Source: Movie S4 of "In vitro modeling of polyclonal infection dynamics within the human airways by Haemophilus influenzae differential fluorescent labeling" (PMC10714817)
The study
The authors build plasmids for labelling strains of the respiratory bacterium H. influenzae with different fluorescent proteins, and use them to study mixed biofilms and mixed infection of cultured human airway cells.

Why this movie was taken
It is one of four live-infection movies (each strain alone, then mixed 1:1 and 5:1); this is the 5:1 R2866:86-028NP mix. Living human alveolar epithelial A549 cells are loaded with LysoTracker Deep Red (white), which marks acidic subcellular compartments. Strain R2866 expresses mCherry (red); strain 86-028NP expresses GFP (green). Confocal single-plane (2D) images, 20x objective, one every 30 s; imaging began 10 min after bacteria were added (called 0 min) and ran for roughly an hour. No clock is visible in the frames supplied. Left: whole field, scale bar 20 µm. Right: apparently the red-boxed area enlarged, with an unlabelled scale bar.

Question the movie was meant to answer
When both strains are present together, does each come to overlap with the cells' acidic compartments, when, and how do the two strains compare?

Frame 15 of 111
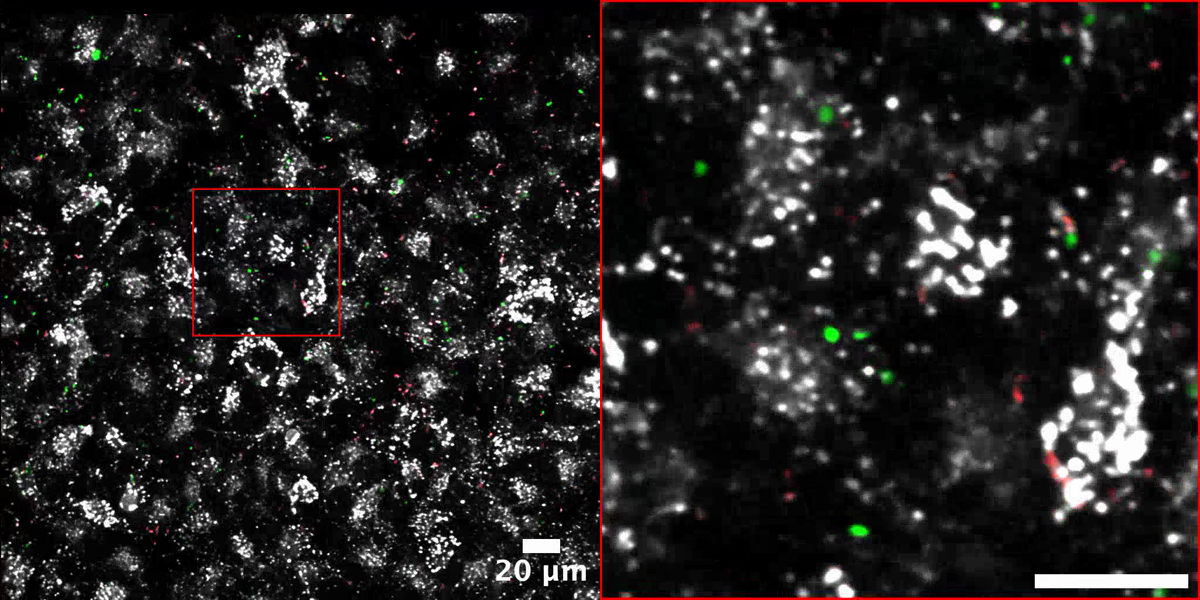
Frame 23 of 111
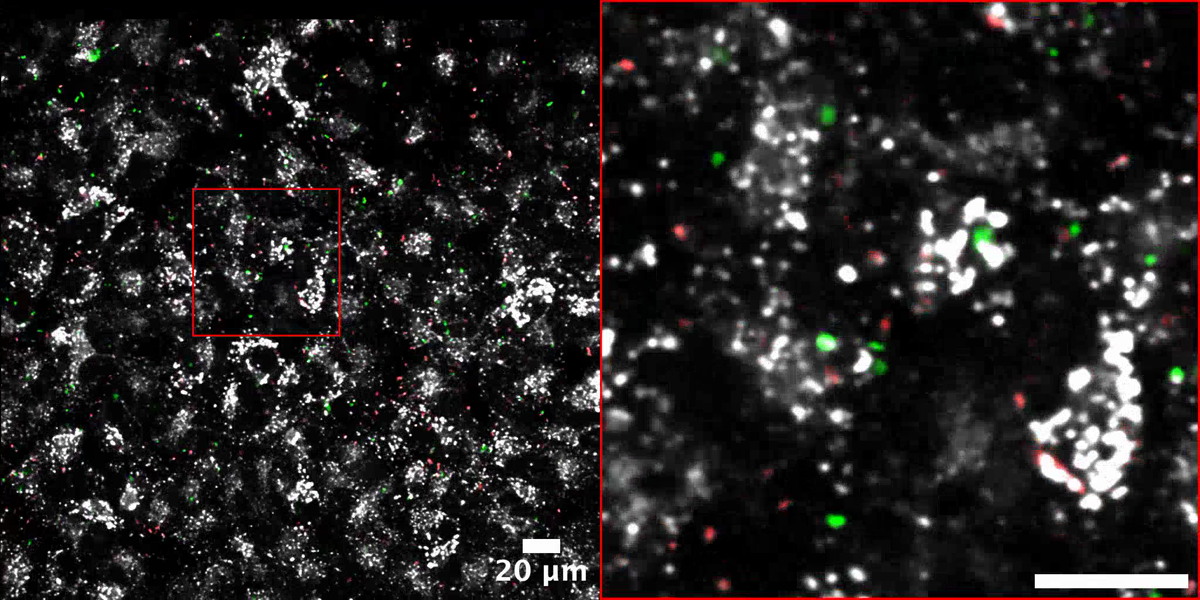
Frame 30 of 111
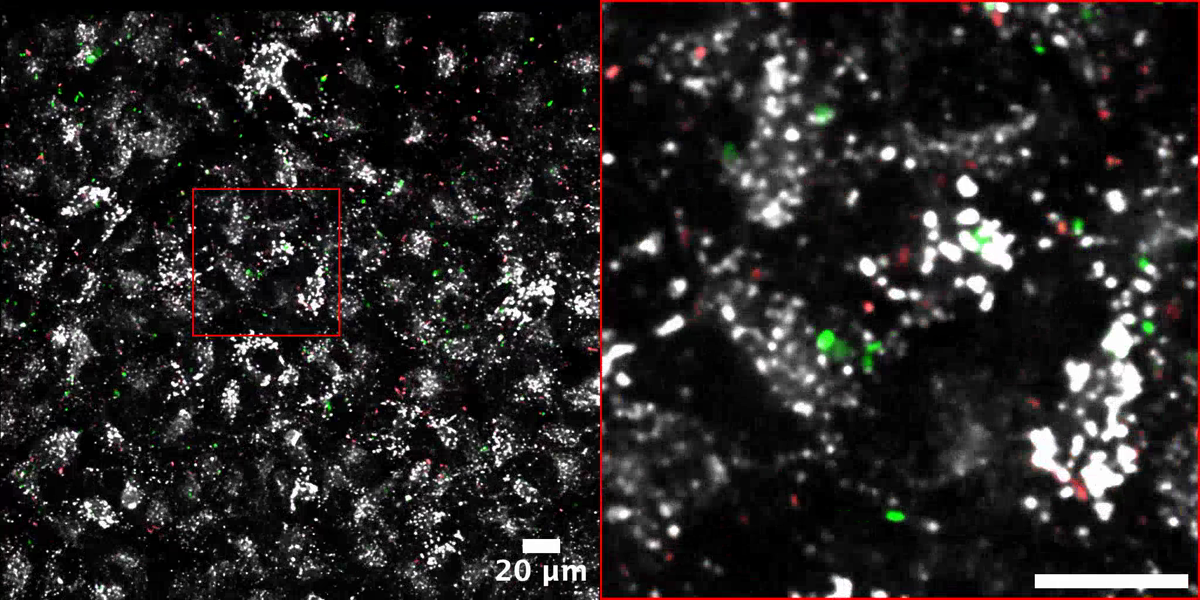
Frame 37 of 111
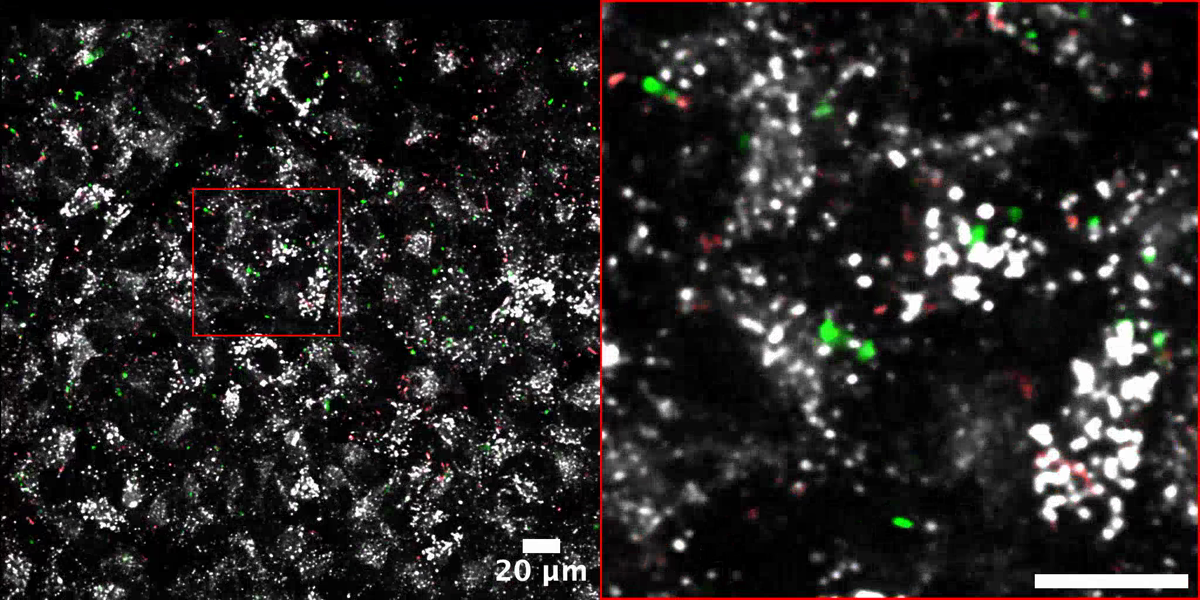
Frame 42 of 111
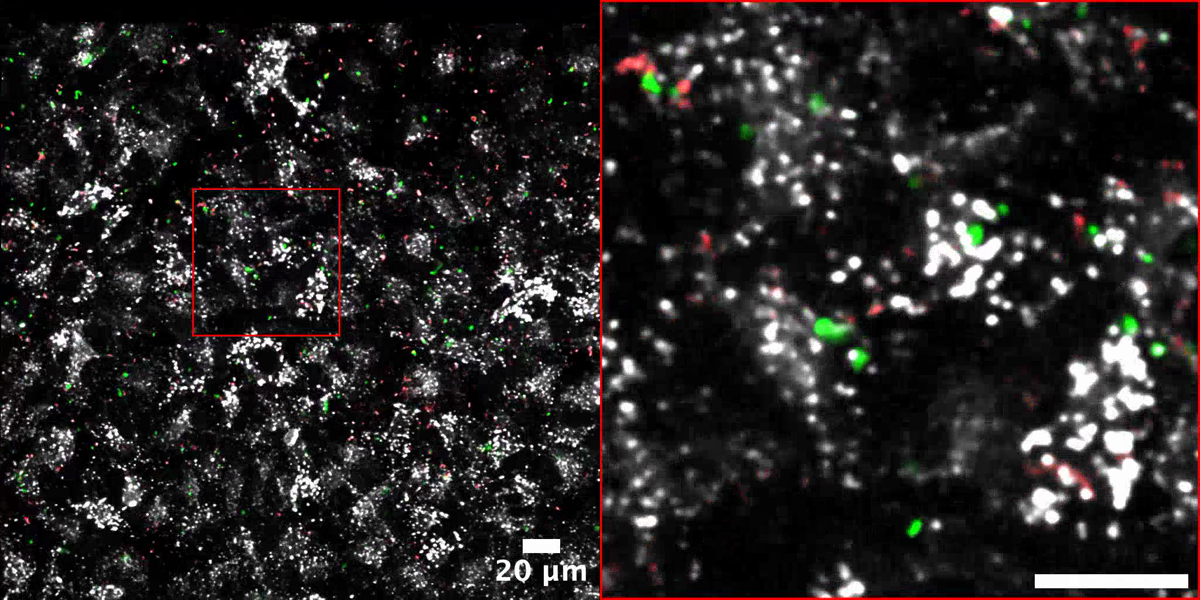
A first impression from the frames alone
A lasting R2866 streak flexes with the host cell and becomes a branched network with dimmer, smoother signal than ordinary R2866 rods. Seen: an elongated mCherry signal holds at one cell for almost the whole movie, pivots, arches and straightens as LysoTracker organelles move. From about frame 95 it appears as thin branched arms threading between puncta and reaching outside the cluster. The arms look continuous and dim, whereas nearby single R2866 bodies are short, bright and often pale-cored. Inference: this may be more than stacked rods. It could be a chain or filament, bacteria lined up in a membrane fold or cell-cell border, an early microcolony, or mCherry-containing material (lysed bacteria or vesicles) coating a host surface or filling tubular host membranes. Shape changes that follow the host cell suggest mechanical coupling. One branched object spanning many organelles does not fit a single phagolysosome.

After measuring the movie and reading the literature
Bacterial streak on a cell, later looks branched
A long red streak on one human cell, which later looks branched, is real, but its faint arms are as bright as ordinary single bacteria, so a clump or string of bacteria is the simplest reading, although its individual bacteria could not be made out.

The tests that would settle what this streak is (depth sections, a host membrane marker, a bacterial DNA or septum stain, an inside/outside stain) cannot be run on this movie. What follows is limited to one streak on one cell.

The streak is real. Nothing red is there at frames 8-10; by frame 14 it is 7-8 µm long, and it then pivots and arches beside the acidic organelles. It therefore landed or came into focus almost complete. Later the red signal at this cell is about fourfold higher, and branched-looking arms reach outside the white cluster.

Two parts of the first description fail. The arms are not unusually dim: with one mask for both, they match single bacteria at 4 of 4 frames, and only the main streak is brighter. The network is also less continuous than it looks. Without gap closing it is 8-16 pieces, the longest 8-18 µm, and at frame 111 two pieces of about 8 µm. Between frames 58 and 95 much is hidden or broken, so a single lasting object is inferred. Motion with the cell is weakly supported (r=0.27) and the red moves about twice as far as the organelles.

A clump or string of bacteria is the best reading, about 65%. The streak is mostly wider than single bodies, and long red objects are commoner than random overlap predicts: 36 of 384 against 4.55 expected. Eleven exceed 7 µm at the end; five of these stay over 5 µm in at least 19 of the last 20 frames. In one of the eleven, separate pieces at frames 54-66 precede a lattice and then a straight column. That is one case, with a 4.8 µm object already present at frame 50 and a sudden jump at frame 70, so it does not prove gathering, and single bacteria were never resolved in the target.

Controls: the GFP-only movie has no red objects. No other movie has one over 7 µm, but they hold far fewer bacteria; at similar counts the 1:1 movie has 6 of 140 over 5 µm against 10 of 175 here. Long green objects also occur, so this is not special to R2866.

Fig 5A shows these structures without comment, and the graphs plot only overlap area. The nearest paper opened, PMC3369423, shows both strains between airway cells by electron microscopy; microcolony formation is cited in PMC4403991. Only the live time course is new, and its cause is untested.

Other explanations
1. One filamentous bacterium at the start (about 15%). For: smooth look, arching, 7-8 µm at landing. Against: usually wider than single bodies, uneven; later branches would need other material. Not excluded by a missing septum stain.
2. mCherry-containing debris or vesicles on or inside host membranes (about 10%). For: branched arms. Against: arm brightness equals whole bacteria, sudden arrival. Brightness alone cannot exclude it.
3. Chance overlap of separate rods at several depths as the whole story (about 8%). For: unclosed late signal is 8-16 pieces. Against: the null and the streak's persistence over frames 12-54.
4. Host autofluorescence or crosstalk (about 2%). Against: 0 red objects in S2 at 6 of 6 frames tested, nothing at this cell before frame 11. S2's display settings for an empty red channel are unknown.
Compatible with any of these except 4: alignment along a cell border, fold or ruffle as the reason for the line shape (no marker; untested). Median filter, compression and saturated display contribute to the smooth look.

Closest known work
Nearest opened: PMC3369423: R2866 and 86-028NP lie between epithelial cells and shed outer membrane vesicles in airway tissue at 5 days by electron microscopy. Same strains; it does not describe live streaks on A549 cells in the passages read.
PMC4403991 (opened): its reference list names Hap-mediated microcolony formation on epithelial cells (Hendrixson & St Geme 1998; Fink 2003); originals not opened, known here by title only.
PMC7461124 (opened): NTHi on or next to microvilli, only extremely rarely between cells.
PMC10167379 (opened): clusters of internalised NTHi.
PMC4860508 (opened): nothing relevant in the passages found.
PMC5479554 (abstract only): EPEC microcolonies over cell junctions; another organism.
Searches on filamentous H. influenzae in host cells gave no match.
Left as new: only the live time course of one streak and one bead-to-column clump.

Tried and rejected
A check failed on an argument; redone in a check. 
A check red counts contained residue of the drawn box (S2 gave 9-13 false objects); discarded, redone in a check (S2: 0 at 6 of 6 frames). 
A check lengths used a gap-closing step that inflates the network; a check repeats without it and gives shorter, broken lengths. 
A check power spectrum showed no clear cut-off; not used. 
Specificity to R2866 rejected: long green 86-028NP objects also exceed the null mean (frame 111: S4 24 of 258, null 2.6; S3 29 of 352, null 4.4; S2 10 of 146, null 1.0), though some early frames, e.g. S2 frame 60 (2 of 68), do not exceed its upper limit. 
Specificity to the 5:1 mix not shown: density differs about tenfold from S1. 
Counts of long red objects fluctuate (20 of 332 at frame 95, 36 of 384 at frame 111), so a smooth rise is not claimed. 
A general accretion mechanism was not supported: histories of the 11 long objects are mixed.

